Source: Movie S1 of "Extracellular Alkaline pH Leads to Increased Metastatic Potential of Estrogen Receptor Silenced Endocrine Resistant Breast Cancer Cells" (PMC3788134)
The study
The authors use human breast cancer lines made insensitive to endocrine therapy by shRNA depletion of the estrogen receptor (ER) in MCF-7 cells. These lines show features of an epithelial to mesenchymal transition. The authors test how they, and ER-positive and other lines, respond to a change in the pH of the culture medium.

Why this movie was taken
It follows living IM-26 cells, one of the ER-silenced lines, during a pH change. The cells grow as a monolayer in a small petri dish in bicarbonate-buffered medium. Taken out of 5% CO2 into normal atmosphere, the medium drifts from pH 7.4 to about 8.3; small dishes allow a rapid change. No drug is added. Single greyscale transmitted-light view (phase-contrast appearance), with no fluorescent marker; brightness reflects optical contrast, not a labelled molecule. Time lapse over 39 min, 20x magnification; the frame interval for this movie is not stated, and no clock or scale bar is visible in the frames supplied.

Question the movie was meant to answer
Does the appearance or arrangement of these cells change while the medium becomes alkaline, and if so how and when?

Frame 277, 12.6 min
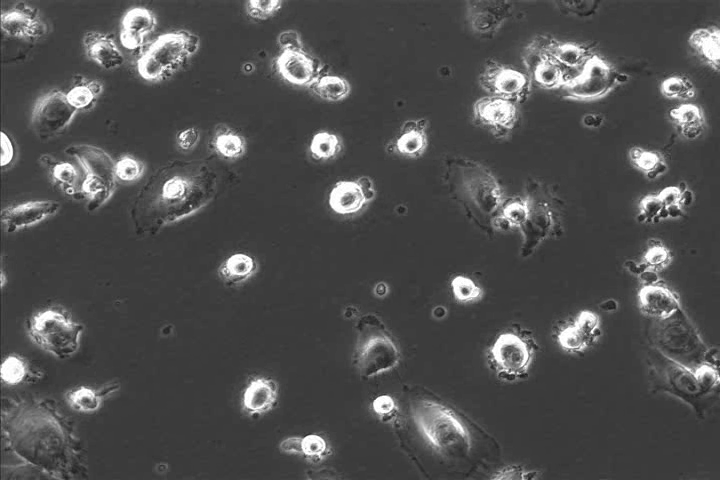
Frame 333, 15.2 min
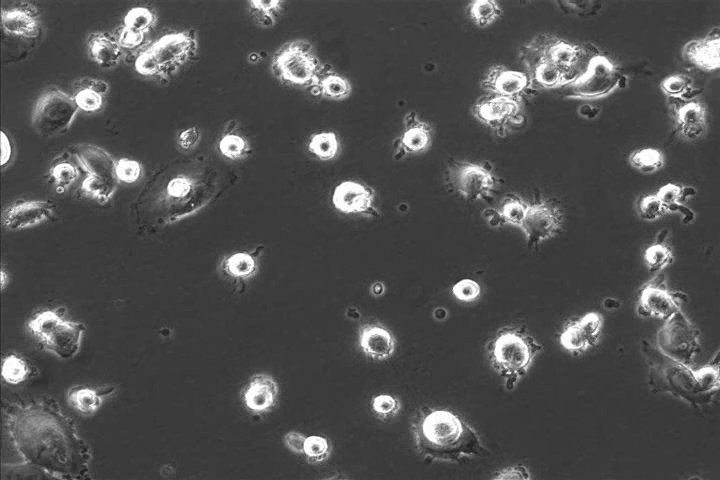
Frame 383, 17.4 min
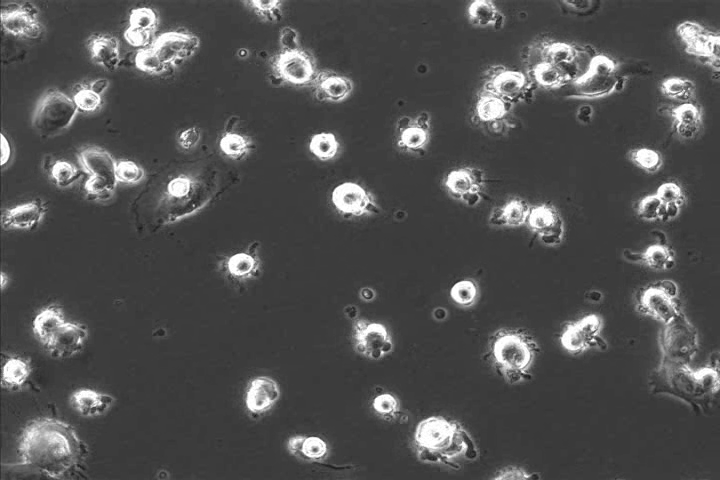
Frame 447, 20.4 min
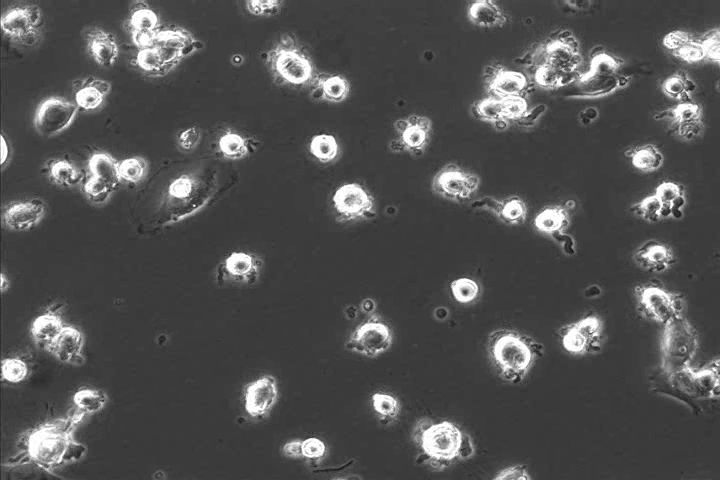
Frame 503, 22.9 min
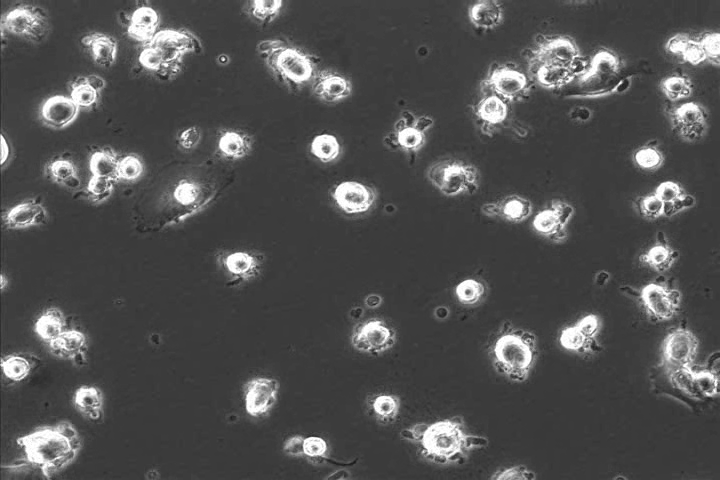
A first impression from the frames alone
Long processes recur at the pole facing away from the attached partner. Seen: the cell domes by about 7 min while keeping its partner. It then repeatedly sends long dark processes from its upper-left pole (about 11.1, 17.4, 24.5, 27.1-27.9, 31.2, 33.4 and 37.9-39.0 min), opposite the contact. Between these it shows short blebs elsewhere. Most other rounded cells move their bleb site around. Inference: the surviving cell-cell contact may set a cortical axis (stronger or more contractile cortex near the junction, weaker cortex opposite), so contact biases where blebs form even without migration. Alternative: the weak pole is set by the oval shape or by an old adhesion. The sampled frames are few, so the bias could be partly chance.

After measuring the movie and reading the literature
One cell keeps blebbing from the same side
After rounding up in alkaline medium, one breast cancer cell kept pushing out long blebs from the side facing away from its neighbour, but this is one cell, the side is only loosely opposite the neighbour, and some unattached cells also have a favoured side, so an effect of the contact is not shown.

The decisive tests come first. Removing the partner, or imaging the cortex, cannot be done here. An angle survey over many pairs was not achieved: one pair was measured and one inspected. No independent movie exists. The cause is therefore untested.

What is seen concerns one cell. After ER-silenced breast cancer cells round up in alkaline medium, an oval cell sends out long bleb-like processes from its upper or upper-left side from about frame 221 to the end. By hand, 49 of 50 longest processes lie in the half facing away from its partner. A debris-masked automatic measure agrees on a favoured side (R=0.59, p=0.0012 after correcting for autocorrelation), and the two halves of the movie predict each other in 12/16 and 14/15 bins.

'Opposite the contact' holds only loosely. The opposite pole is near 152 degrees. By hand, early processes average 96 degrees, with 1 of 17 within 30 degrees of the pole, and later ones come closer. This shift is not independently confirmed: automatic early directions were 149 and 130 degrees, partly because debris was picked as a process. The contact also does not clearly survive: a visible gap opens by about frames 510-580 while the blebbing side persists, though a thin tether cannot be excluded. A second touching pair blebs from the flank beside its junction, and one cell blebs towards its former neighbour. Another, c348, blebs roughly away from its neighbour, which favours the contact idea.

Other cells give a mixed control. Of 11, six have a favoured direction and four survive correction for multiple tests; five do not. The cleanest isolated cell, c240b, is only weakly biased, and c412 blebs from several sites by eye. So a favoured side does not need an attached partner, but it is not general, and several of these cells had neighbours earlier.

My preferred account, at about 60%, is a bleb-prone side intrinsic to the cell. Long axis and contact axis coincide here, so shape cannot be separated from contact. The last edge to retract faced the first blebs, a single observation.

The S2 file, described as recovery, matches S1 played backwards; the reason is unknown. Figures 1-3 and the searched text report rounding and area, not bleb position. The nearest opened papers show adhesion-focused blebs (PMC7588466) and intrinsic bleb polarity (PMC4328143). Only the setting is new, and interest is low.

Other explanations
1. Contact, or a memory of it, sets the axis (about 15%). FOR: far half 49/50 by hand, 26/31 automatic; c348 blebs roughly away from its upper-left neighbour; the automatic early direction (149) is close to the opposite pole, though debris and fused masks contribute. AGAINST: 1 of 17 early hand readings within 30 deg of the pole; the bias continues after a visible gap; junction-edge blebs; 1 other touching pair sends long processes from the flank beside the junction; c382 blebs towards its former lower-right neighbour. The causal test (removing the partner) cannot be run.
2. Oval shape (about 15% as sole cause). FOR: long axis about 150 deg, aspect 1.5-1.6, nearly the contact axis, so the two cannot be separated in this cell. AGAINST: early hand readings lie about 55 deg off; nearly round cells c348 and c412 (aspect 1.14-1.17) are also biased.
3. Old adhesion or last-retracted edge: a version of the best explanation; one cell by eye, untested.
4. Chance or measurement artefact (about 10%). FOR: autocorrelated blebs, debris and halo errors, one selected cell. AGAINST: p=0.0012 after autocorrelation correction and held-out halves agree; drift is small.

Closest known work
Nearest: PMC7588466 (opened by keyword). In zebrafish germ cells E-cadherin keeps consecutive blebs close together at the front. Same: repeated blebs from one region and a link to cell adhesion. Differs: migrating cells in vivo, tested genetically.
PMC4328143 (opened by keyword): high contractility gives stochastic, cell-intrinsic bleb polarity without external cues. Same: a single persistent pole needs no contact. Differs: one stable bleb and fast migration.
PMC9337749 (opened by keyword): review of bleb positioning. PMC5532237 (opened by keyword): geometry predicts bleb sites in Dictyostelium. PMC9016622 (not opened, abstract only): thrombin-induced blebbing in a breast cancer line.
Left as new: only the setting, a recurring bleb side in non-migrating, alkaline-rounded breast cancer cells. Six searches found nothing on bleb direction relative to a partner in such cells.

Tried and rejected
Automatic maps of a check: contaminated by debris, halos and fused bodies. Tip lists of checks: my first report used their lone-cell R values (0.71-0.74) as similar to the oval cell; repeating the measure with static debris masked and autocorrelation corrected lowered them to 0.53-0.68 and removed c437 (0.72 to 0.03), so that claim is narrowed to 6 of 11 cells (4 of 11 after correction). A check cut the pair apart and masked debris, but still picked debris early and another cell's bleb late, so it cannot settle the early angle. c457 and c372 were dropped for unstable tracking. Movie S2 was rejected as a repeat. Scripts in checks (end) and 10 failed and were redone.

